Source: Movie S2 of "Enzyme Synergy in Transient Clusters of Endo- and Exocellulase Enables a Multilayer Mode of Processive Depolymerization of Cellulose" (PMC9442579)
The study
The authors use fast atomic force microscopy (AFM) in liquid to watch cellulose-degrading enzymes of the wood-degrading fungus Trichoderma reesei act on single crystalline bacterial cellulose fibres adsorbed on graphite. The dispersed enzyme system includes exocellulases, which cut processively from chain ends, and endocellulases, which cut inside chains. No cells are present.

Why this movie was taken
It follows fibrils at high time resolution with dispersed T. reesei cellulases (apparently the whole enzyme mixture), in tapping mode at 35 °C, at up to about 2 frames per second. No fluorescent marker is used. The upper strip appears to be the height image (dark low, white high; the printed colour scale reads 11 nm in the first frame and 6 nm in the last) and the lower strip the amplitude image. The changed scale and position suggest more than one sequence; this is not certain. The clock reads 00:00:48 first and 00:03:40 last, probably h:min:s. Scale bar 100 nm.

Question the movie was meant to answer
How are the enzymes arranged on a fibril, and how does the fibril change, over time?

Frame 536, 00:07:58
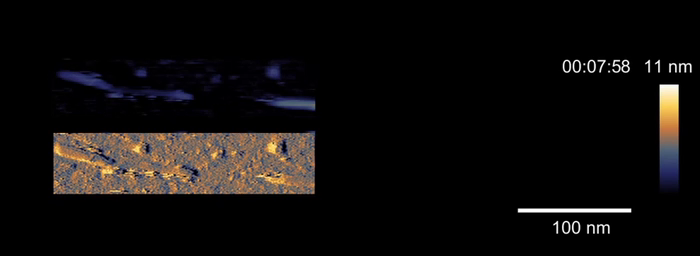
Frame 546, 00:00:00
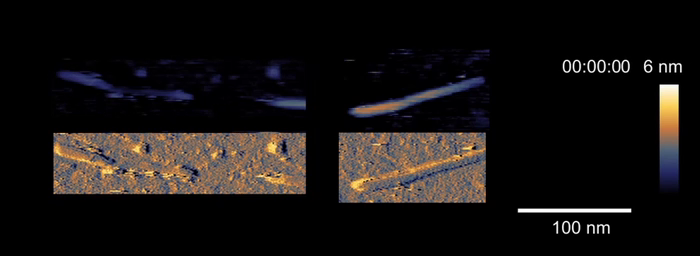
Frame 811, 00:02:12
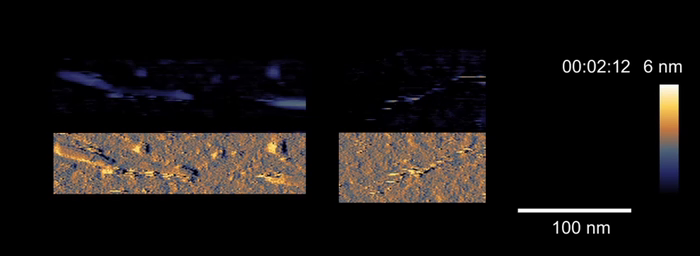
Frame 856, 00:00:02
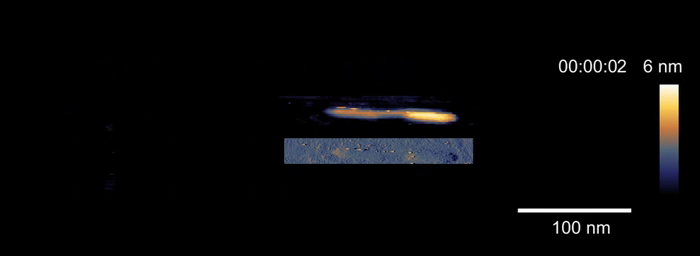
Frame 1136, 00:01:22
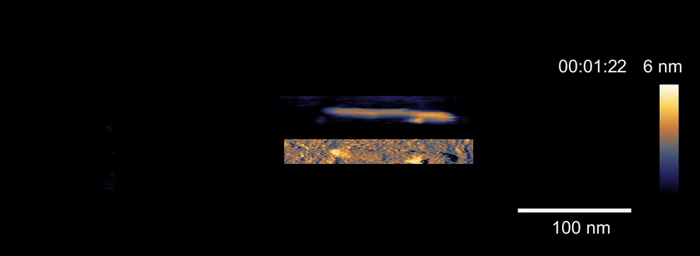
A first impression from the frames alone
A compact cluster moves with the front, leaving fragments behind and intact fibril ahead. Seen: a knob about 5 nm high and 20 nm wide sits on the free end at 1:27-1:34, material covers the first 40 nm or so at 1:42, and a cluster lies about 70 nm in at 1:50. By 1:57 the remainder in view is gone. Inference: several enzymes may advance together and remove the whole thickness, which the background does not state for dispersed, non-complexed fungal enzymes. The speed is near the upper values noted for single Cel7A molecules, so layer-by-layer removal in turn seems too slow and parallel removal is more likely. It is not proven that the same cluster moved, since sampling is only about one image per 8 s here.

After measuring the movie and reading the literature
Enzyme-sized blob leads loss of cellulose fibril
In one event, a blob that is probably a group of enzymes gathers on the loose end of a cellulose fibril, and most of the fibril then disappears along its length within about 16 seconds behind a similar blob, which is the kind of event the source paper was written to report.

Two tests that would settle the interpretation are missing or came out weak. Nothing labels the blob as enzyme and images are 7-8 s apart, so its identity cannot be followed. And when blobs were counted across this movie, only 3 of 17 episodes preceded a large loss of volume; 14 did not, and one large drop in the third sequence occurred without a detected blob. A measured Cel7A-only control was inconclusive, since the same measure did not tie blobs to loss after Cel7B either.

The observation itself holds, for one event on one fibril. By 1:19 the fibril is about 2.2 nm high with one free end in view. At 1:27 a knob 5.2 nm high and about 21 nm long sits on that end, and at 1:34 it is still there, lower. At 1:42 raised material covers roughly the first 45 nm. At 1:50 a compact blob lies about 75 nm in. Behind it, the first 28 nm are empty and the next 35 nm hold fragments with 46% of their former volume; ahead, 90% remains. By 1:57 most is gone, though about a fifth of the volume lingers as streaks on the old axis.

Volume first rises, from 1848 to about 2060-2080 nm3, then falls 78% in about 16 s. This suits arrival of protein followed by fast removal. The blob's excess area, 117-154 nm2, lies in the paper's range for clusters. A cluster leading the loss is therefore the best reading of this event, at about 0.65. Hydrolysis as the sole cause is inferred, not seen. Similar end clusters appear by eye in 1 of the 3 other movies opened, S4 after Cel7B.

None of this is new. The source paper's central claim is that dispersed endo- and exocellulases form transient clusters, at defects and fibril ends, that move together and strip whole fibrils. The caption of this movie presents its first two sequences as prominent examples; Fig. S1 shows an almost identical run; Figs 3-5 plot and model it. Control figures S2-S5 are described as free of active clusters, although S3 shows large, barely active Cel7A aggregates. The first reader's argument for parallel removal is the authors' own calculation.

What remains is small: this event is at or above the top of the plotted speeds and leaves fragments, so some cellulose may have been released or swept off by the tip, as the authors describe for Movie S3. The data cannot decide. Score low: correctly seen, already reported.

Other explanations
1. Loosened cellulose detached or was swept by the tip, enzymes only starting it (about 0.25 as main cause). For: streaks and fragments at 1:50-1:57; speed at or above the paper's plotted top; the authors attribute fibre removal in Movie S3 to the tip, though with another probe. Against: ordered loss from the free end; the fibril kept its form under scanning from 0:00 to 1:19, although slowly thinning.
2. Several unrelated deposits, not one moving cluster (about 0.25, overlapping). For: 14 of 17 blob episodes in the movie came without large loss, 1 of 2 on this fibril; sparse sampling. Against: the 1:50 blob marks the front.
3. Cel7A jam or inactive aggregate (about 0.05). Cel7A alone does form large mobile aggregates, but they are described as barely active (Fig. S3), and jams halt degradation.
4. Display, drift or splice artefact (below 0.02): continuous clock, fixed scale, fibril ahead keeps its position.

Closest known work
Nearest: PMC9442579 (source, opened): same movie, same phenomenon, same interpretation. Left over: only this event's fragments and its speed at or above the top of the plotted distribution.
PMC8576811 (opened at passages): same group, 2021; T. reesei cellulases ablate fibrils directionally with minimal fragmentation and productive transient clusters are speculated about; cellulosome-attacked fibrils become mobile and are removed by the tip. Differs: no resolved moving cluster in the passages read.
PMC8390518 (abstract only): single quantum-dot-labelled Cel7A, not clusters.
PMC4828794 (abstract only): AFM of CBH I peeling microfibrils, not a moving mixed cluster.

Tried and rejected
Repeated or spliced frames as the cause: rejected, five distinct images. Redistribution only: total volume rises first, but tip-broadened volume cannot separate protein from swollen cellulose. Blob as general predictor of loss: not supported, 3 of 17 episodes in the main movie. Measured Cel7A-only control: discarded as evidence, because the same measure also failed to tie blobs to loss after Cel7B; S3 blobs up to 7493 nm2 are drift or edges. No-blob comparison for this fibril: not possible (0 usable windows). Firm rate budget: abandoned, counts uncertain about twofold.

